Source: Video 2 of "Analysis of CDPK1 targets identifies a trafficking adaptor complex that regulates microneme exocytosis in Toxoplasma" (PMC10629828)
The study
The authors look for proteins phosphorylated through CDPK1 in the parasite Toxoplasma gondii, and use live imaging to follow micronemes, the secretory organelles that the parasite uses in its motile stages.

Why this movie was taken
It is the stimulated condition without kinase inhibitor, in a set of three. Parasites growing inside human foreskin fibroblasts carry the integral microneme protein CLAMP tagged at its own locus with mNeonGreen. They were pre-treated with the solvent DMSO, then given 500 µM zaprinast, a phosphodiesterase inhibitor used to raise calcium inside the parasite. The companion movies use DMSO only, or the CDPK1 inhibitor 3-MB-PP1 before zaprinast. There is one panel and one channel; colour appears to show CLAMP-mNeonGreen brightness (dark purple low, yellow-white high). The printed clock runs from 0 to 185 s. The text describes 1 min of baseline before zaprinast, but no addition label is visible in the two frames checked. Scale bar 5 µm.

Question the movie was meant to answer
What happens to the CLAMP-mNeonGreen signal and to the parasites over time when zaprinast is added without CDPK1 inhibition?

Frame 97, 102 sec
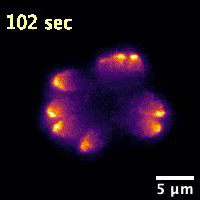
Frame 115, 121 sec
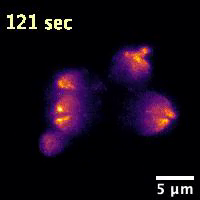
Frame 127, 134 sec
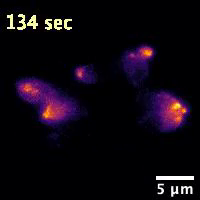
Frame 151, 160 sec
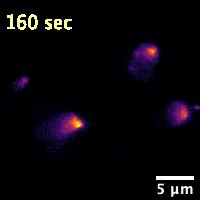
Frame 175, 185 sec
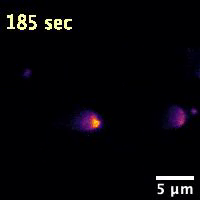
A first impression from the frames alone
A CLAMP-positive punctum appears just ahead of a pointed apex after it rounds up, then stays with the parasite. Seen: at 140-147 s this apex carries a very bright, narrow tip spot. By 153 s the parasite has rounded, the tip is blunter, and a separate small CLAMP punctum lies about 1 µm beyond its edge, with no visible bridge. The punctum persists to 185 s and shifts in the same direction as the stationary parasite by a similar sub-micron amount, while the apical store dims to a crescent. Inference: apical material may have been pinched off or deposited on a membrane ahead of the tip, or the apex may have passed through a narrow opening that hides the link. Known: CLAMP has been linked to the moving junction during invasion, so CLAMP at a membrane contact is plausible, but no junction is shown here. Alternatives are the tip of a second parasite (possibly the pair member lost between 140 and 147 s), a thin protrusion, or sample drift carrying both objects.

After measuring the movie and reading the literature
Small bright dot ahead of a stalled parasite
In one Toxoplasma parasite, a dot of a labelled secretory-organelle protein sat about 1 micrometre ahead of its front end for half a minute after it rounded up, but the movie cannot show whether the dot is a thin extension, a shed fragment or part of another parasite.

Untested first: no membrane marker, depth series or bleaching exists for this movie, so whether the dot is attached cannot be decided. The drift test lacked a fixed object and the bridge test was inconclusive. Everything below concerns one event, one of about eight visible apices; 0 of 5 other movies repeats it in full.

What is seen. The right-hand pair comes apart between 140 and 147 s, leaving one member with a very bright narrow apex. One acquisition later it is round and blunt, and a CLAMP-mNeonGreen dot lies ahead of it. The dot is real: it is in all six acquisitions from 153 s (6.4 s apart), 0.5-0.7 µm wide, where there was almost no signal at 147 s.

What suggests a link. The 147 s tip lies 0.24 µm from the line joining the later apical store to the dot. Spacing stays at 2.2-2.4 µm and steps correlate (r = 0.84, five intervals). The upper parasite of the same vacuole has a bead joined by a waist before gliding away, video 6 has a bead on a neck, and HOOK-depleted parasites in video 9 show an apical bead before egress.

What speaks against it. The dot holds 3-7% of the body signal, while the upper parasite's bead is its brightest part. Dot and body differ in sideways displacement, 0.35 against 0.11 µm. The excess in the gap, 10-14 units early, is matched by residuals of -12 to +10 elsewhere and is lost by 185 s. The neighbour covered the dot's area at 140 s, and the crop ends just to the right.

I favour a narrow extension or trapped tip of the same parasite (about 40%), then a piece of another parasite (30%), then a detached fragment (25%). These are inferences; no opening, tether or scission is seen, and nothing here supports a moving junction.

The source figure of this experiment, Figure 6, stops at 1:49, before the dot; its supplement shows PCR, and the text read scores CLAMP only before egress. The imaging Methods were beyond the retrievable text. The nearest opened paper, PMC10690463, mentions rare vacuole trails at apices during host contact; PMC6893294 describes constriction during invasion. What remains new is one dot of unknown identity, worth a modest score.

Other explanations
1. Detached or deposited apical fragment (about 25%). For: new spot; steady intensity while the body dims; no residual link at 185 s. Against: separation is not caught in any image; the dot roughly travels with the body.
2. Apex or fragment of another parasite, including the pair member lost between 140 and 147 s (about 30%). For: that member overlay the dot's later area at 140 s (mean 11, max 38) and then vanished; the crop ends about 0.5 µm to the right. Against: at 173-185 s the spot is isolated with signal falling to background on its right, and it stays put for 32 s.
3. Shared drift of two unrelated objects: compatible with 1 or 2; could not be excluded.
4. Noise, compression or splicing (under 5%): six acquisitions, spot peaks 59-78 on a near-zero surround.
Moving junction: untested; no junction marker.

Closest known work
PMC10690463 (opened by passages) is nearest: CLAMP is a microneme membrane protein needed for rhoptry discharge, and in rare cases apical ends of parental parasites were associated with trails of small vacuoles resembling evacuoles. Same: small structures ahead of an apex. Different: at host contact, not a CLAMP dot during egress.
PMC6893294 (opened by passages): parasites constrict in the ring-like junction during invasion. Same: narrow passage shapes the parasite. Different: invasion, F-actin/RON2 markers, no CLAMP bead.
PMC4316648, PMC5101828 and PMC10294612: abstract openings only, not opened.
Left as new: one unexplained CLAMP dot ahead of one rounded parasite during egress. No match in 7 searches, which see titles and abstracts only.

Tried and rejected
Noise, splicing or frame repetition: rejected as the cause. Drift test: could not be completed, no fixed object. Bridge test: inconclusive because residuals elsewhere are as large. Dot as bleaching control: not decisive because depth and display scaling are unknown. Discarded: the a check tip-collinearity result and second video 9 bead search (both hit the clock text; the first redone), and the 185 s edge distance in a check (threshold error).

